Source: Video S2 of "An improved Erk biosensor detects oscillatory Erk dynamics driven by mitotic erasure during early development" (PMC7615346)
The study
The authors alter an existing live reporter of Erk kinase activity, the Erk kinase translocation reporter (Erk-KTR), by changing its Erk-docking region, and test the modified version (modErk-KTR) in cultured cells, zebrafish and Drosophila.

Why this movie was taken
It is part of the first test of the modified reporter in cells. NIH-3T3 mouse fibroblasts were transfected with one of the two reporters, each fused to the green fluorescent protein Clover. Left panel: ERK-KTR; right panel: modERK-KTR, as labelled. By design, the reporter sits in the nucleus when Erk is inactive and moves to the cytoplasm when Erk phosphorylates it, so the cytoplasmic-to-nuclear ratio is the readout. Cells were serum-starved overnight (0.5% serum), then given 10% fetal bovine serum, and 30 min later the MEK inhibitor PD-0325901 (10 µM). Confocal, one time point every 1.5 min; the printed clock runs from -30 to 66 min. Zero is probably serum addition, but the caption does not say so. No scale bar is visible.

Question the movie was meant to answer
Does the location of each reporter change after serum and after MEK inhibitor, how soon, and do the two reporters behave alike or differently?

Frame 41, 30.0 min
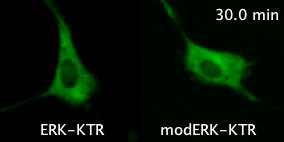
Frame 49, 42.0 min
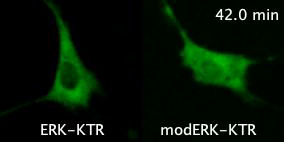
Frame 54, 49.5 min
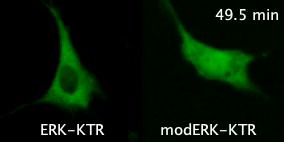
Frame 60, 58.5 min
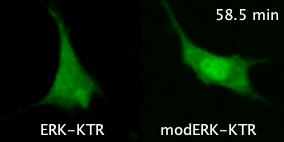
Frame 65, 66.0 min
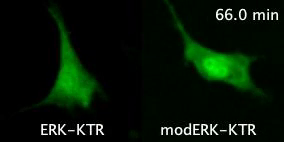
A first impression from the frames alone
ERK-KTR stays out of the nucleus for over 20 min after the inhibitor is due, then refills in minutes. Frames: the modERK-KTR nucleus fills from about 40.5 min and is level with its cytoplasm by about 43.5. The ERK-KTR nucleus is still a sharp dark oval at 49.5 to 51, is shallower at 54 and is level at 57 to 58.5. Established knowledge: MEK inhibition should stop Erk re-phosphorylation, and phosphatases should then let import win. Inference: slow import or slow dephosphorylation would predict an early, drawn-out return, not a long hold followed by quick refilling. A threshold response to residual Erk, a second kinase recognising the original docking region, or later drug exposure in this cell could explain it. This difference bears most directly on what the docking-region change does, but there is only one cell per reporter.

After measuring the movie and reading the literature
One cell's Erk reporter re-enters its nucleus late
After a drug that shuts off Erk signalling, the original Erk reporter stayed out of the nucleus of the one cell shown for about 21 minutes and then returned within minutes, about 13 minutes later than the modified reporter in the one other cell shown; the paper's own 58-cell averages already plot a similar lag without discussing it.

First, what could not be tested. Deciding between a reporter effect and a timing effect needs both reporters in one cell, phospho-Erk, dosing times or individual traces. None is available. The movie holds one cell per reporter and no mark of drug addition.

What is seen. In the one ERK-KTR cell the nucleus stays dark for about 21 min after the inhibitor: log2(C/N) is 1.05 at 30 min, 1.22 at 49.5, zero at 57.1 and -0.63 at 66. The one modERK-KTR cell leaves its plateau at about 36-40 min and crosses zero at 43.9. Fifteen region choices per cell keep these crossings within about a minute. Blurring cannot fill the nucleus. Fig. 3C shows the same two cells in the same states at 51 and 60 min, and Fig. 3B confirms serum at 0 and inhibitor at 30. The observation is confirmed.

What it means. The reader's argument against slow import or dephosphorylation holds: a stretched curve fits worst. A pure delay of about 14 min fits better, but a delay of 19 min with a return about twice as fast fits best, which goes against my first, simpler reading. The late cell also moved abruptly after serum, so fast shuttling in that cell is possible, and so is a threshold response. modERK-KTR also holds, for about 7 min to 90% of its range against 22.

What the paper adds. In Fig. 3B, 58 cells per reporter, the ERK-KTR mean begins falling by about 31.5-33 min, pauses at about 42-51, falls again and meets modErk-KTR by the end; it crosses zero about 10 min later (by eye). So the lag is plotted, while the text says only '15-30 min' and 'comparable'. I infer early and late returners, but mean and SD cannot prove it. If right, the docking region does not force a hold. Late loss of Erk activity in this cell is my preferred account (about 45%); a reporter property is close behind (about 32%), helped by the population lag and by embryo data with a Cdk1 inhibitor, hurt by starvation of these cells and the complete return.

Nearest elsewhere: ERK-KTR in zebrafish skin was still strong 10 min after trametinib and reduced by about 20, read as uptake. The finding is real, already plotted by its authors, and its cause is open.

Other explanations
1. Reporter property (cyclin-Cdk or another kinase using the original docking region, or a threshold response to residual Erk), about 32%. For: the 58-cell ERK-KTR mean crosses zero about 10 min after modErk-KTR; R>A is designed to weaken cyclin docking; in zebrafish blastulae MEKi alone leaves ERK-KTR near or above zero and adding a Cdk1 inhibitor lowers it further; a hold followed by a faster return fits a threshold better than a pure delay. Against: starved fibroblasts, where the authors expect minimal Cdk1 effect; a steady second kinase predicts an incomplete return; the ERK-KTR mean starts falling by about 31.5-33 min and both means end level. Untested in fibroblasts.
2. Ordinary cell-to-cell variation, the two cells being far apart, about 20%. For: one cell each; SD bands overlap; modErk-KTR traces vary strongly in 2% serum. Against: the means differ in shape.
3. Slow import or slow dephosphorylation of ERK-KTR, about 2%. Against: stretch alone fits worst and the return is faster, not slower.
4. Focus or display artefact, about 1%. Against: blur and region tests; Fig. 3C stills agree.

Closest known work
Nearest: PMC7615346 (opened; source). Fig. 3B-C plots the lag in the same experiment and shows these two cells. Left as new: only the remark that this cell's return is later and faster rather than drawn out, and that the ERK-KTR mean has a shoulder nobody comments on.
PMC6170801 (opened): original ERK-KTR-Clover in zebrafish skin with 10 µM trametinib; activity still strong at 10 min, reduced at about 20, full inhibition at 50-60, read as compound uptake. Same: delayed response of the original reporter to a MEK inhibitor. Differs: tissue, drug, no modified reporter.
PMC11871455 (opened, passages): enhanced KTRs; R7A variant lowers cross-talk with a CDK1-inhibitor-sensitive pathway; a PKA reporter falls within 1 min of its inhibitor. No return-time comparison of the two ERK reporters in the passages read.
PMC8977056 (opened, passages): 20 min PD-0325901 pre-incubation blocks ERK-KTR response to serum; ERK responses differ widely between cells. Does not test return.
PMC9167624 (opened, one passage): Drosophila ERK-KTR; nothing on this lag found.

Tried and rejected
Pure delay as full account: rejected as the best fit after a fair rerun; delay plus about twofold faster return fits best. My first comparison used unequal windows. Slow-process stretch: fits worst. Blur filling the nucleus: cannot. Region choice: zero crossing firm, onset not. Addition jolt: no power. Two-group arithmetic from Fig. 3B: consistent but does not discriminate. MEKi step in S1 or S3: none.

